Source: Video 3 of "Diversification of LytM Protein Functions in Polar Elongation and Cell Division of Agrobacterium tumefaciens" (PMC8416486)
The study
The authors delete or deplete each of the four LytM-domain proteins of A. tumefaciens, a rod-shaped plant pathogen that normally elongates from one pole, and examine cell shape, growth and division. LytM proteins cut the peptidoglycan cell wall or regulate enzymes that do. EnvC is a LytM protein whose catalytic site is degenerate; in other bacteria it is known as an activator of wall-cutting amidases.

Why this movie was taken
It follows the envC deletion strain (ΔenvC) live; Supplementary Video 1 shows wild type on the same kind of pad. Cells grow on a 1.25% LB agarose pad at room temperature (about 23 °C). Single panel, DIC (transmitted light), grey scale; no fluorescent marker. One image every 10 min, 91 frames, played at 8 frames per second. The printed clock runs from 00:00:00 to 00:15:00, which at this interval reads as days:hours:minutes, so 15 h. Scale bar 2 µm.

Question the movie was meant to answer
How do individual cells without EnvC grow and divide over time, and what shapes do they and their descendants have?

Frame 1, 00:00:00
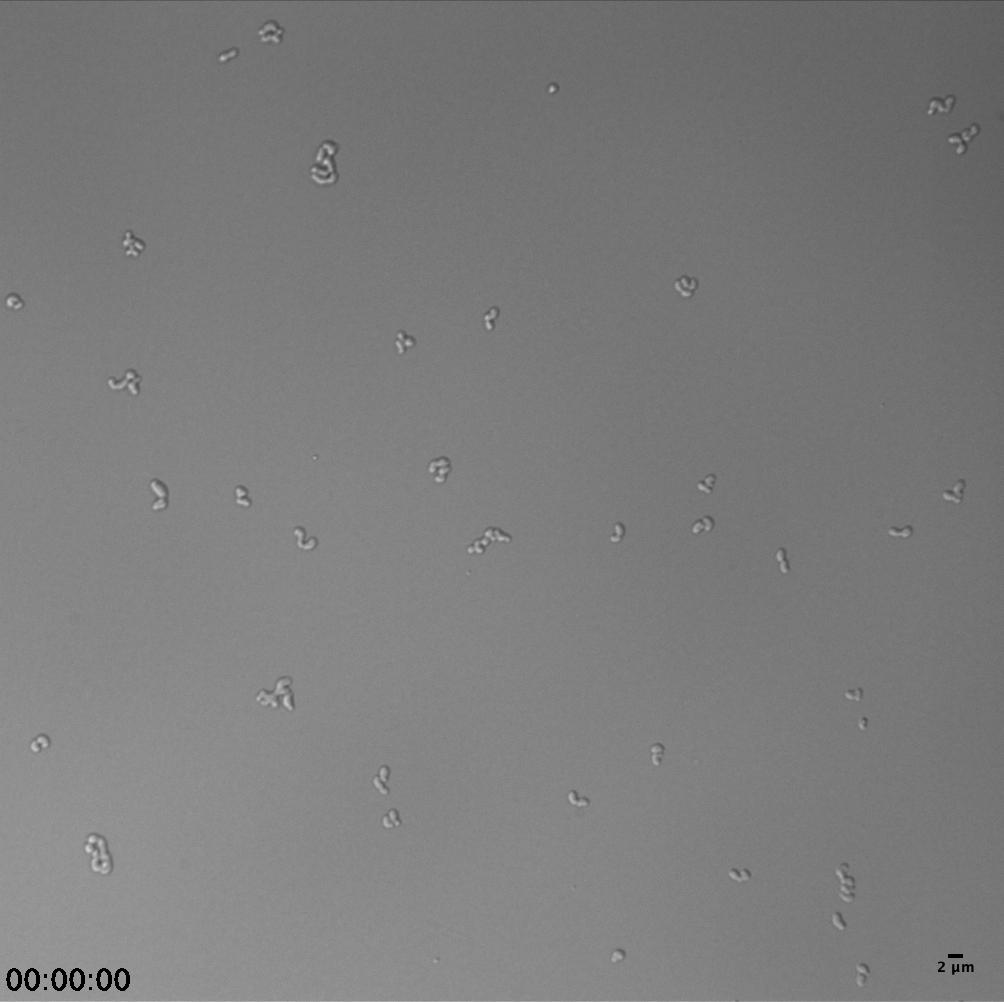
Each Agrobacterium cell is a short rod held in shape by its peptidoglycan wall. Normally it inserts new wall at one pole, then shifts synthesis to midcell, where the envelope constricts and wall-cutting enzymes split the shared septal wall so that two siblings part. In other bacteria, EnvC cannot cut wall itself because its catalytic site is degenerate. Instead it switches on amidases at the division site, and losing it leaves chains in Xanthomonas [PMC6638016]. Whether it does the same here is what deleting it tests: if so, cells should still grow and constrict but be slow to separate, and wall could be added in misplaced or distorted ways.

At the start, the ΔenvC population already looks abnormal. Wild type on the same kind of pad starts mostly as single straight rods (Video 1), whereas here most bodies are pairs, zigzag chains or clusters of short, plump lobes joined at notches, about 3–6 µm long. The cells themselves are also bent into arcs and hooks, and the authors call the strain hypercurved, so the wall is probably laid down unevenly around the cell. A few cells in two left-hand groups are clearly broader than the rest. The notches suggest that constriction can begin and that finishing separation is the weak step. Transmitted light shows outlines only, so a notch could be an open constriction, a closed septum or two cells merely touching, and some lobes could be branches.

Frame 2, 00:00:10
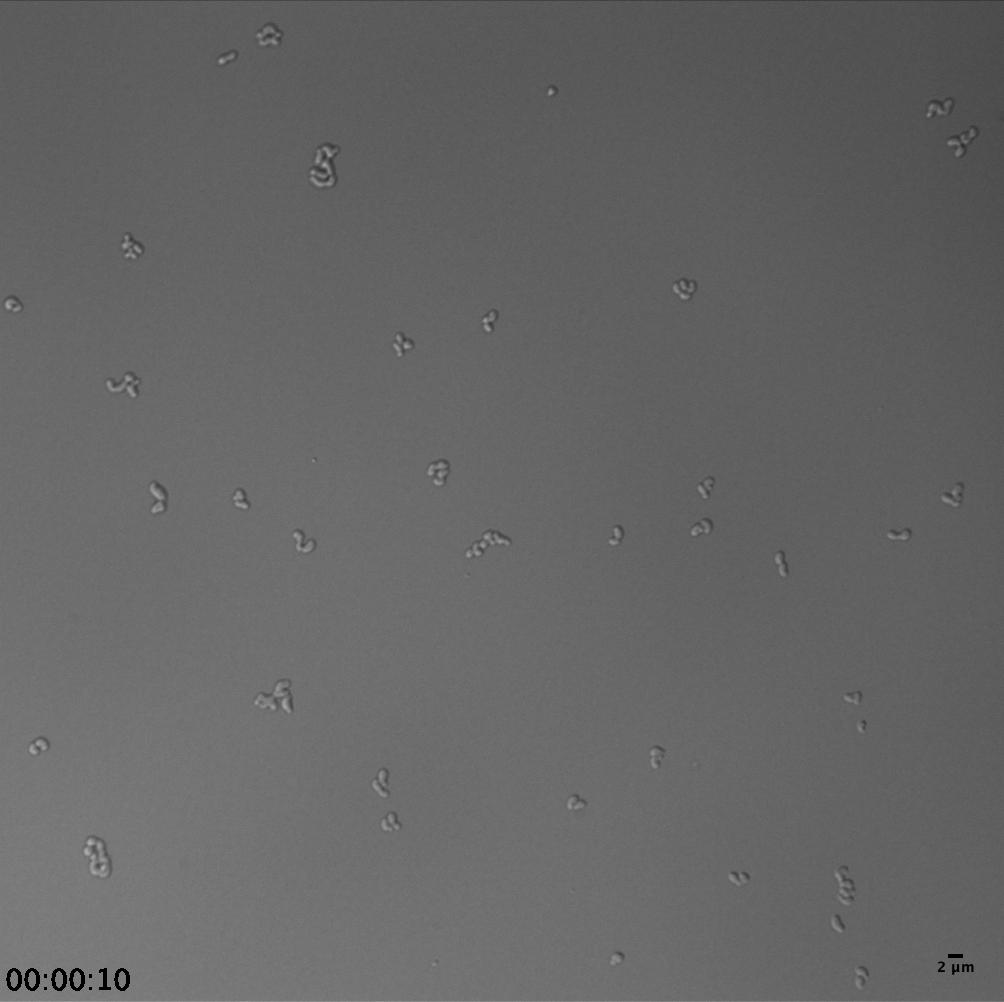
The ΔenvC cells are still in their starting arrangement, with no clear elongation, new notch or completed separation. That is expected, since *Agrobacterium* typically takes a few hours to double, so ten minutes would add only about a tenth of a micrometre to a short cell, too little to read here.

The one hint of change is in how some lobes sit relative to each other. A bent pair in the lower middle of the field has folded from an open V into a compact heart shape, and the upper lobes of the largest cluster lie at a different angle. A fold this quick is a pivot at the junction, not growth. It does not by itself show a defect: in wild type on the same kind of pad, two new siblings often swing from end-to-end to side by side within 10–20 min as their septum gives way. The pair could therefore be finishing a normal division, or be held by a narrow link, or be merely touching and settling on the fresh pad. Most chains and clusters keep their shape, so their lobes are probably attached rather than chance neighbours, but one interval cannot settle it.

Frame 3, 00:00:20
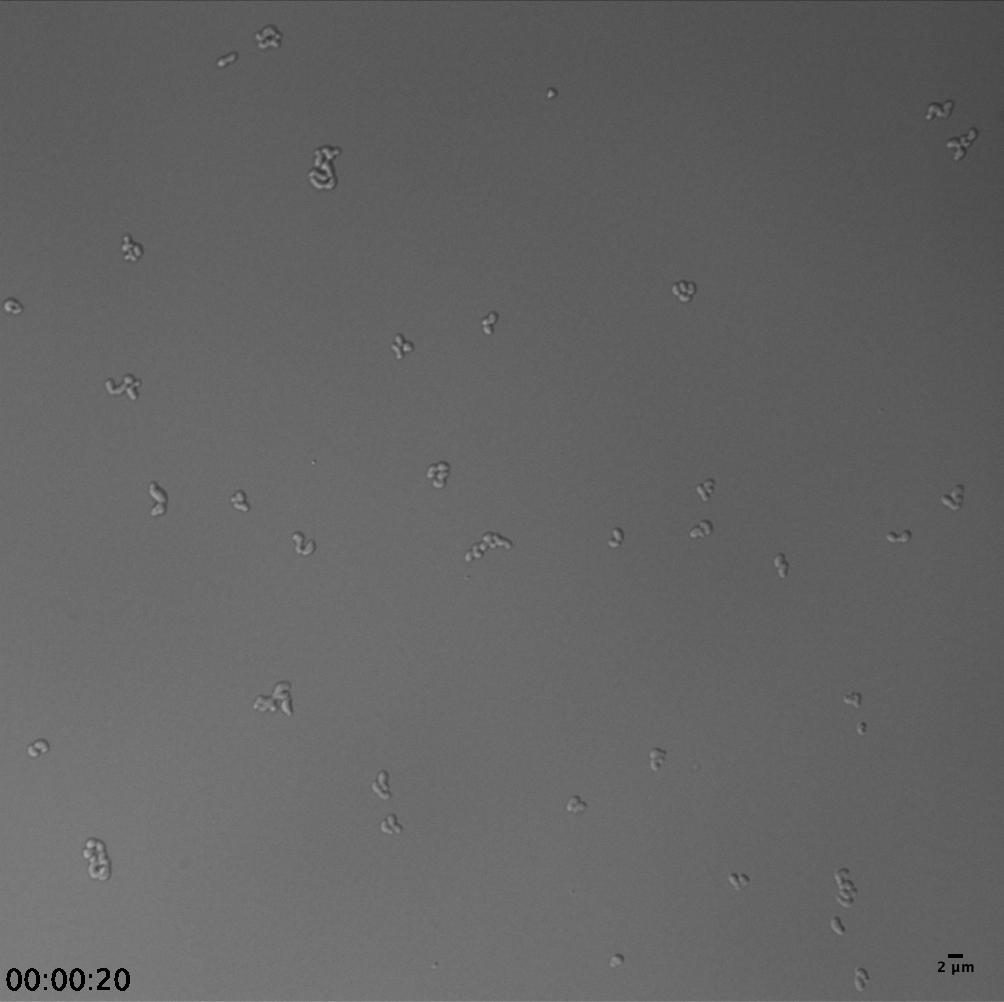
The ΔenvC cells still show no measurable elongation, new constriction or completed separation, as expected this early. What continues is slight folding at existing junctions. The bent cell left of centre closes a little, its free arm now more upright, and a short chain right of centre looks more compact, its lobes less in line. The heart-shaped pair noted earlier has not reopened, so its fold was not just a passing wobble.

Closing at a notch without moving apart could mean that the lobes share a narrow, flexible bridge of envelope, as expected if the septal wall is incompletely split. It could equally be the ordinary slide of fully parted siblings into side-by-side contact, or settling as the pad dries. The larger clusters keep their arrangement, so attachment remains likely but unproven, and nothing yet shows whether these lobes can grow.

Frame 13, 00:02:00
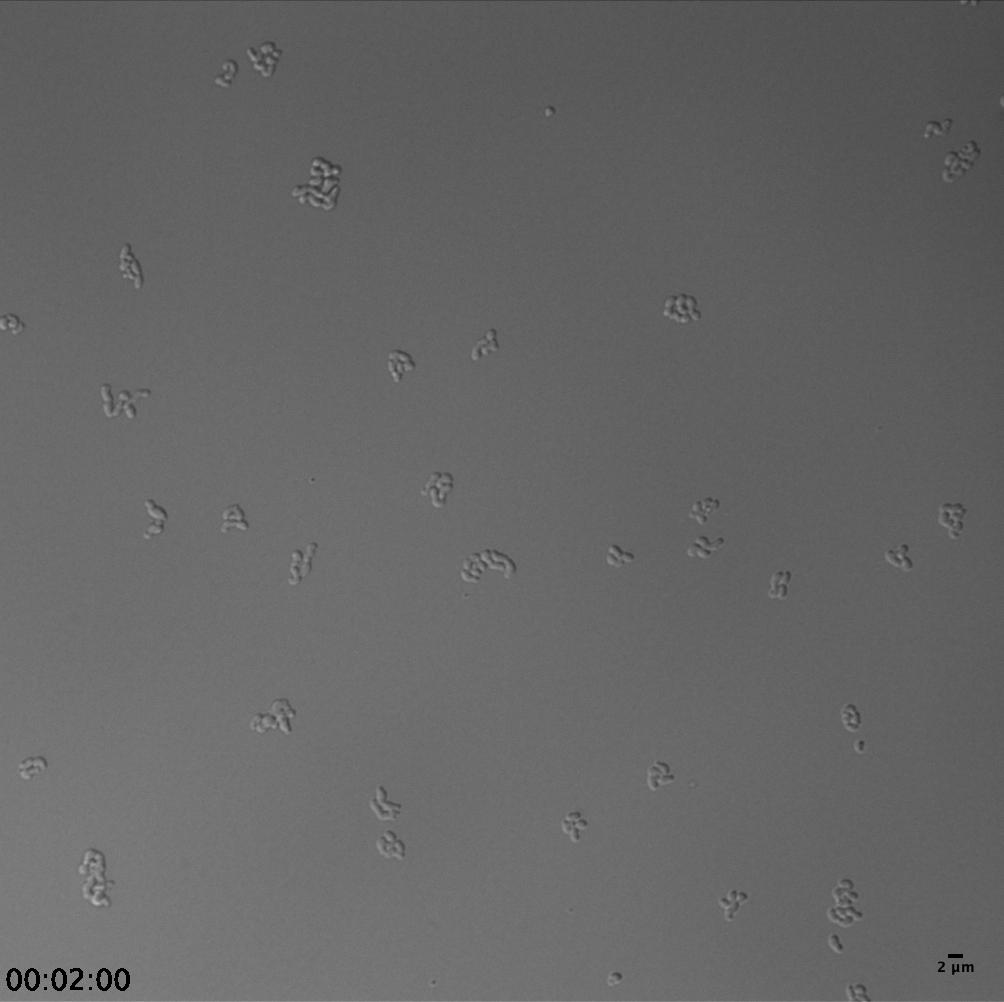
The ΔenvC cells are now clearly growing and constricting, and they curve as they do it. Over 100 minutes most groups gain length and lobes step by step: the compact group right of the field's centre goes from about four lobes to roughly seven or eight. Wall synthesis and the start of division therefore do not need EnvC.

The clearest shape change is in the lone rod at upper left. It starts nearly straight, bows into an arc within the first hour and is a tight, notched hook by 2:00, with no neighbour pressing on it. So the bend arises in the cell's own wall, probably because more wall is added along one side or at a misplaced growth zone. Wild-type rods on the same kind of pad stay nearly straight. The U-shaped cell left of centre likewise brings its arms parallel, then extends them.

New lobes stay with their group and none moves clear. That alone says little about separation, since wild-type siblings also remain side by side on agarose; what differs is that the wild type pack as straight, parallel rods.

Not every body is growing: the tiny round one near the top, a short rod near the lower right corner and a zigzag chain at upper right barely change, perhaps because they are dead or dormant.

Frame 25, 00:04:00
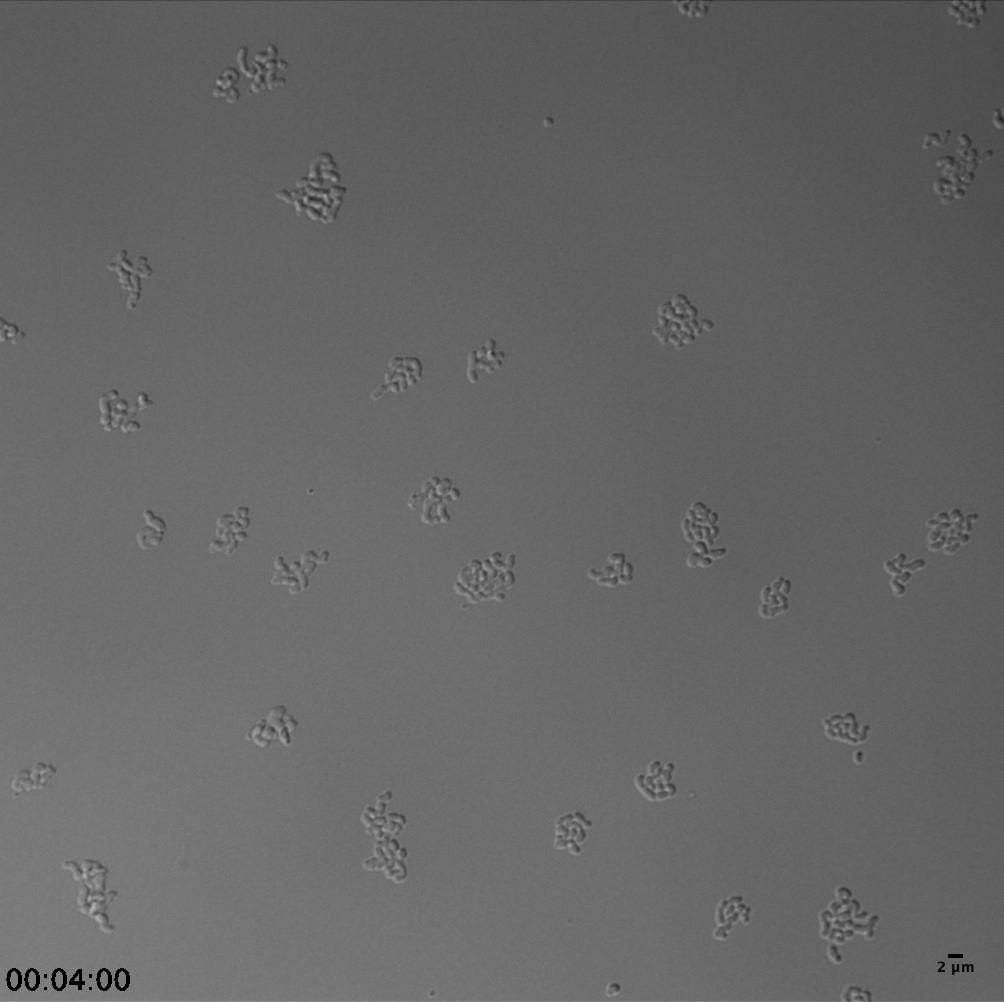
The ΔenvC cells keep growing and constricting while most descendants stay packed together. The compact group right of centre goes from about eight lobes to roughly fifteen, and the footprint of all groups doubles in about 2.4 h, close to wild type on the same kind of pad (about 2.3 h). Losing EnvC therefore distorts shape and arrangement without slowing early growth much.

Curved growth continues. The hooked cell at upper left closes into a ring, and the arched central chain fills its hollow and becomes a rounded mass. A small notched group to its right folds into a ball, then pushes out an arm.

Separation is not fully blocked. On a left-hand group, the base of one outward arm pales, and from about 2:30 its tip lies across a clear gap. That tip goes on growing and adding a lobe by itself, so it is a living cell that has parted. Either its link finally split, or the cell joining it to the group died and faded; a very thin bridge would escape DIC.

Some groups carry narrow or Y-shaped projections, perhaps misplaced polar growth or just overlapping cells. Neighbouring groups have met by expansion, so contact alone does not show shared ancestry. The S-shaped group at left curls up with little gain, and the tiny round body still does not grow.

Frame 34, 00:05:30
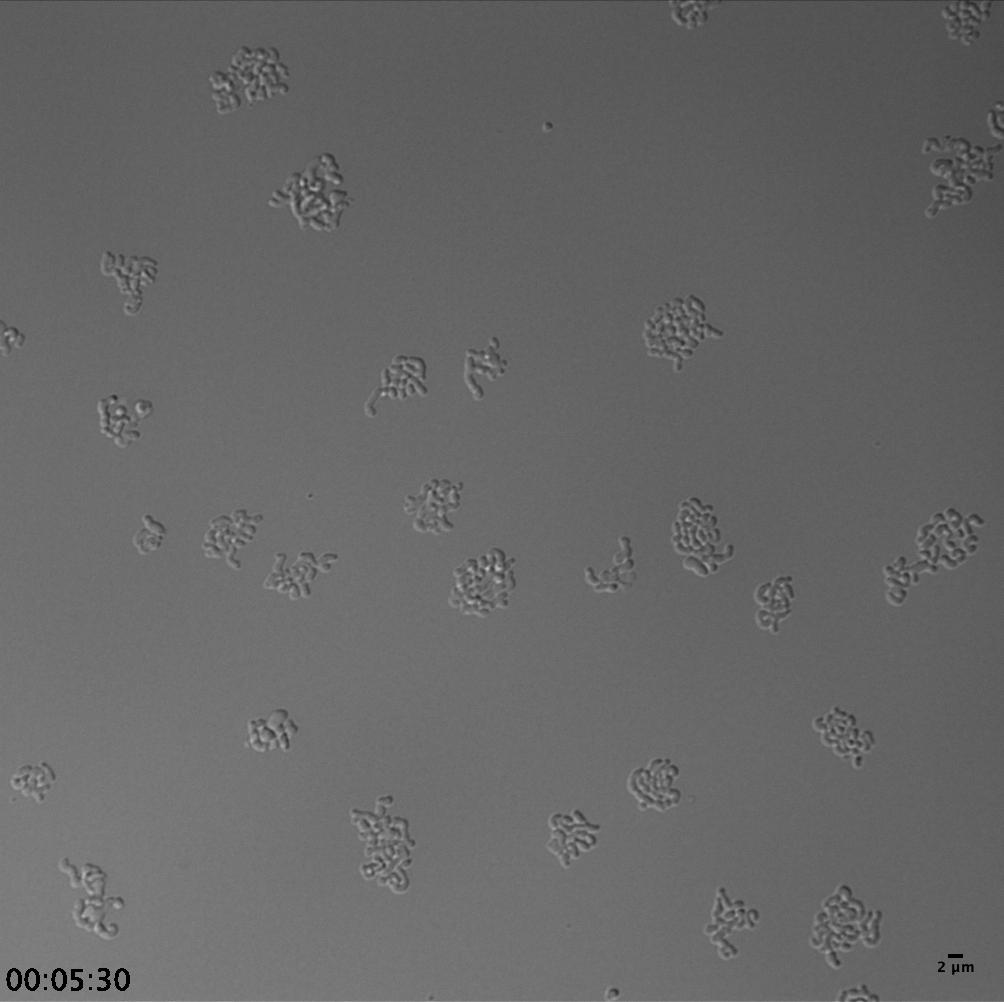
The ΔenvC cells keep elongating and constricting, and most groups gain lobes gradually while their descendants stay together. Free ends show best how they bend: on the lower-left group an arm reaching onto open pad curls smoothly into a hook, with nothing in its way. This again points to curvature built into the growing wall rather than to chains buckling under pressure. Groups also open outward. The small group right of centre unfolds over about an hour, extending one arm until it forms a notched V, and the curled group at lower right spreads into a branched star. Siblings sliding past each other could contribute.

Swelling is now obvious in a few left-hand groups, at least one of which already held broad cells at the start. A round lobe stands out in the group below left of centre, and another at the edge of a left-hand group has enlarged. Probably the wall there is being added or remodelled without proper rod-shaping. In the central mass, bright overlapping lobes suggest that crowding is pushing cells out of plane.

The cell that parted from its left-hand group has become a small cluster of its own beside it, so it can divide alone. The gaps in the upper-right group have largely filled, so they remain weak evidence for separation. The curled left-hand group still grows little.

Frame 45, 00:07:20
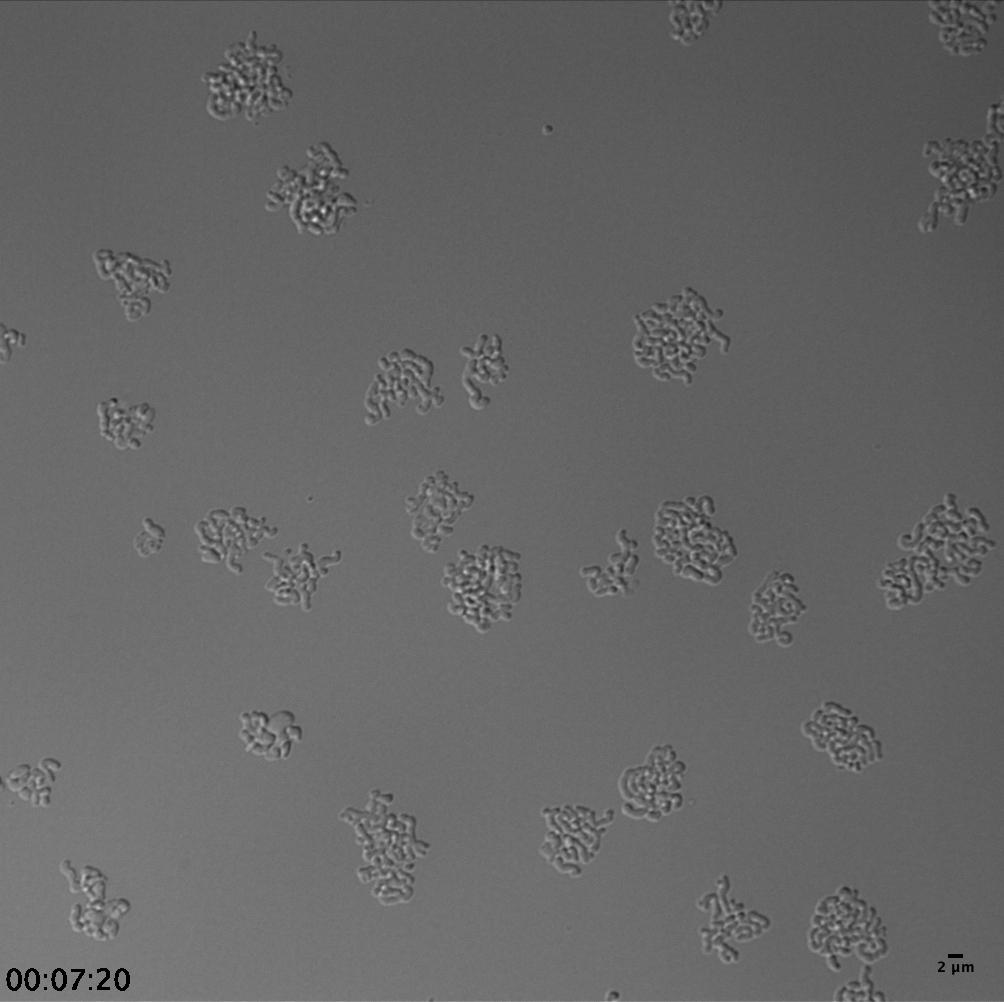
Most ΔenvC groups keep adding cell mass and notched lobes, and much of the growth now fills gaps and thickens projections. The compact group right of centre broadens and absorbs its free arm, which bends back against it. The arched central mass closes further, and the two lobed masses at far right, joined earlier by a narrow neck, become nearly continuous. In the lower-right coiled group, curved rows wrap its edge, as expected of arc-shaped cells packed together, and the group grows onto the small inert body that lay beside it. No cell visibly disperses onto the open pad, though limited movement on agarose could also explain that.

Growth is becoming more uneven. The group with the large swollen lobe below left of centre still enlarges at about the average rate, by nearly half, part of it the lobe itself. A passing tilt is therefore less likely and a local loss of rod-shaping more likely. Two other left-hand groups with swollen cells gain only 15–20% while the fastest compact groups gain about 70%, so disturbed wall assembly may also slow them, or sick cells may both swell and stall. Bright overlapping lobes in the upper groups suggest continued piling out of plane.

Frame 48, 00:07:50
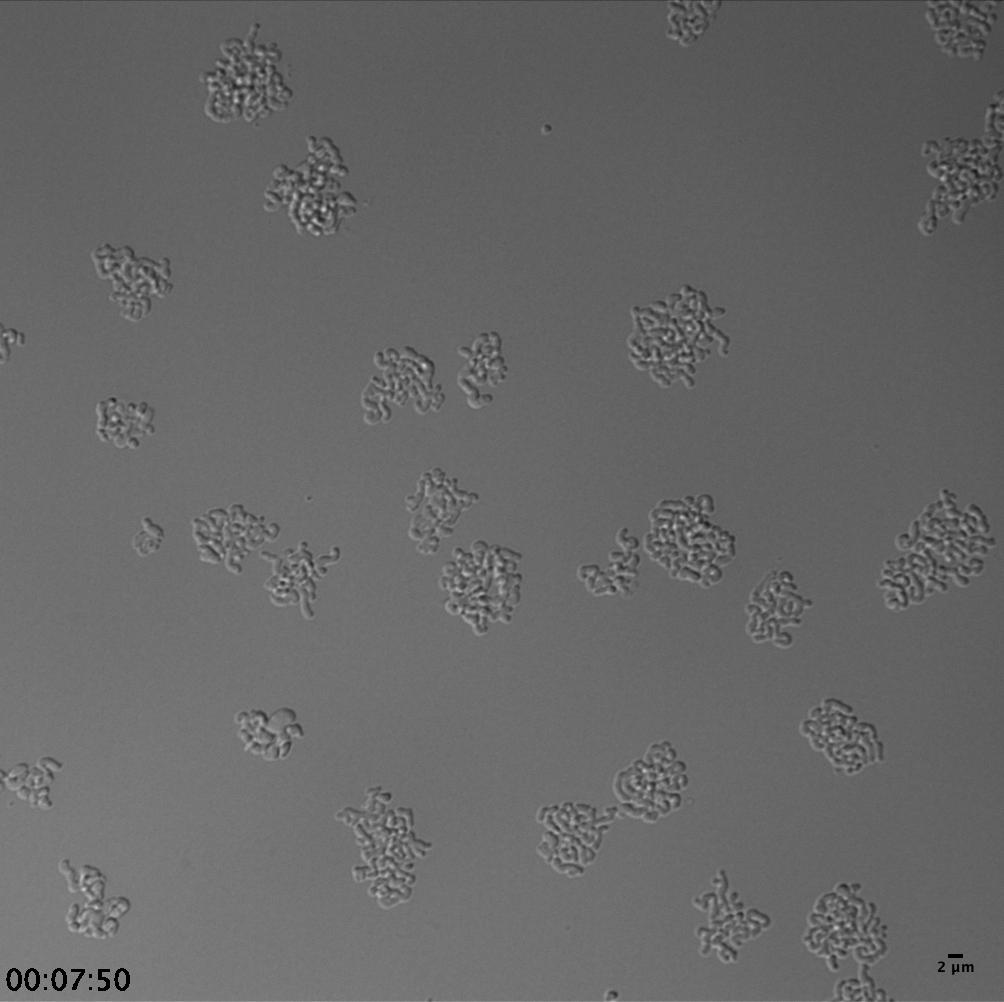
The ΔenvC groups are still growing at their edges, and their free arms go on bending. In the arched group above centre, the tip of the left arm, already curved, tightens gradually into a hook as it lengthens. Steady bending during growth fits cells whose walls are curved as they are made. A different, faster change occurs in its smaller neighbour: between 7:20 and 7:30 its smooth tail kinks and draws in against the main mass, with no comparable gain in length. That step looks mechanical, probably a weak junction giving way under compression, or one sibling slipping past another. The arms bend without shedding lobes, which fits links that flex but do not readily split, although adhesion could also hold them. A new bright spot on the arched group's crest suggests a lobe being squeezed upward.

Other arms lengthen outward, including the lower arm of the spiky left-hand group and the thin projection on the uppermost group. Two groups at lower centre now touch through an arm, so from here their boundary no longer marks ancestry. The large swollen lobe persists with little change.

